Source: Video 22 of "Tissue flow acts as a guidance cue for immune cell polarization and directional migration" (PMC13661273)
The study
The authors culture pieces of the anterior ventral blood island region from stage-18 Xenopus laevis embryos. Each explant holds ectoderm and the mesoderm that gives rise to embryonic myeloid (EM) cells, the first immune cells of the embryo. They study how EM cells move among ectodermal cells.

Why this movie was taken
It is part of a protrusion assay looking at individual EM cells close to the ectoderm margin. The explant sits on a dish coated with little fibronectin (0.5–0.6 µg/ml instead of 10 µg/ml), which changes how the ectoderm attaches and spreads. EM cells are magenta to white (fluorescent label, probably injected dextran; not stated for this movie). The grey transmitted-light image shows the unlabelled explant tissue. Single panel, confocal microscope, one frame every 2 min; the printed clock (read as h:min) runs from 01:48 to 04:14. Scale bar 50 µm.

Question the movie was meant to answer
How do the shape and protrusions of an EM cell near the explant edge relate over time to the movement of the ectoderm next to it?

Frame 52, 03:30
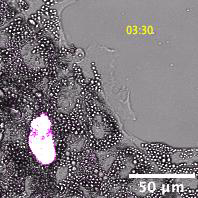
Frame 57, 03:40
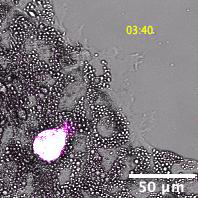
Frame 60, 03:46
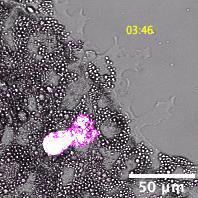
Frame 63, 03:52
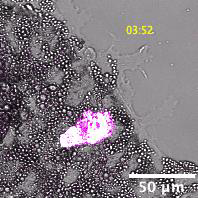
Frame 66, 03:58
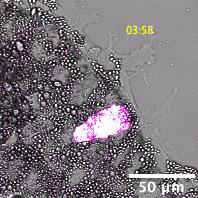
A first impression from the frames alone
EM migration begins after local ectodermal spreading, with a lag and a switch from narrow arm to broad fan. Frames and notes: local advance starts about 03:14, protrusion resumes 03:24, a broad speckled fan forms by 03:46, and the whole body then moves at up to about 2 µm/min, faster than neighbouring tissue. Earlier fronts were lobes or arms that collapsed. Inference: spreading ectoderm may thin or open contacts, deposit matrix or present tension that allows a flatter, adhesive protrusion. The lag suggests remodelling is needed rather than simple dragging. One cell cannot exclude an intrinsic change with time.

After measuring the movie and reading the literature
One immune cell re-extends after tissue respreads
In one frog explant, one rounded immune cell put out a new protrusion about 4–12 minutes after the surrounding tissue turned outward and then crawled faster than the tissue, a sequence the source paper already describes, while the claimed change from narrow arm to broad fan did not hold up.

What cannot be shown comes first. The recovery is one event in one cell, none of the five other movies opened can test its lag, and nothing here tests cause. Inside this movie, only one of the cell's two large outward extensions followed outward tissue flow; the earlier one grew while tissue moved inward at about 1 µm/min. Of two immune cells present during the first inward movement, only the tracked one shortened.

The sequence itself is real. The explant edge withdrew by more than 50 µm, was nearest at frames 40–44 and advanced from frame 45, clock 03:16. Tissue above the cell turned outward at frame 43 and tissue to its right at frames 45–47. The cell was a ball 22–25 µm across, budded at frame 49, clock 03:24, and was 39 µm long by frame 52. The delay is 4–12 min, depending on the clock. Later it moved outward at 1.9–2.4 µm/min while the edge moved at 0.7, so it was not merely carried.

The change from arm to fan is not supported. After the turn came a compact lobe, a thin tip and then a broad, dim, speckled front. Fronts nearly as wide, and equally dim ones, occurred before the fastest retraction. Broad fronts also appear in normally spreading tissue (Video 2) and at the first frame of an optogenetic movie (Video 23). The label is saturated and one plane is shown, so the speckle may be thin or out-of-focus cytoplasm.

Two rivals remain. An intrinsic protrusion cycle fits the arm that grew against the flow. Mitosis would explain the pause: the round cell held a dim straight bar for most of frames 40–48 and then became bilobed. No pair of daughters was seen, and a cell in Video 24 rounded without visible division. In Video 13, elongation did not follow local flow in low fibronectin, but the test is coarse.

The source paper already uses this movie to report collapse on retraction after a delay and regain on spreading, with 22 events, plus a 5-min directional delay and arguments against dragging. The Peer Review File and page 2 of the Reporting Summary add no fan switch. Figure images were unavailable, so the plotted re-extension lag was not seen. Related motion or tension sensing is known in macrophages in collagen and zebrafish germ cells. What is left as extra is one cell's lag and speed. Flow helping to trigger this protrusion is likely, about 60%, resting mostly on the paper's larger data; matrix, thinning and adhesion are untested.

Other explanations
1. Intrinsic protrusion cycle that coincides (about 22%). For: the arm that grew against inward flow; lobes, arms, fans and rounded shapes in normally spreading ectoderm. Against: the paper's 22 aligned events and optogenetics.
2. Mitotic rounding explains the pause (about 15%). For: a dim bar about 8–13 by 4–6 µm, held at 40–60° in most of frames 40–48 (frame 46 gave 75°, frame 39 gave 148°), then a bilobed shape. Against: two separate daughters never seen; lobe merges back; lobe axis (97–109°) is not perpendicular to the bar; no chromosome label; saturated display; a cell in Video 24 rounds without visible division.
3. Passive dragging (under 5% for the later migration): cell 1.9–2.4 µm/min, edge 0.7.
4. Optical cause of the speckled fan alone (about 50%, separate question): thin or out-of-plane front under a saturated display; single plane, untestable.

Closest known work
PMC13661273 (opened): nearest; same movie, same loss and regain, a delay reported for the loss and for direction. Left as extra here: this cell's re-extension lag and its speed relative to the edge, n = 1.
PMC6478854 (opened, passages): macrophages sense velocity of local matrix displacement; moving surroundings as cue, but collagen pulling, not cell-on-cell.
PMC10110502 (opened, passages): zebrafish germ cells change protrusion type with cortical tension of neighbouring cells; closest to the proposed protrusion switch, other cell type, no re-spreading step.

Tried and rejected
Arm-to-fan switch by width profile: rejected. Second cell and earlier extension as internal repeats: 1 of 2 each, against a strict rule. Video 13 PIV versus aspect ratio, lags −20 to +40 min: null in low fibronectin, weak power. Mitosis by bar geometry: suggestive, unproven. Edge rays are noisy on lower rays at frames 53, 55–58, 71, so tissue displacement served as a second clock. Video 23 and 24 (10 min each) are too short for the lag.

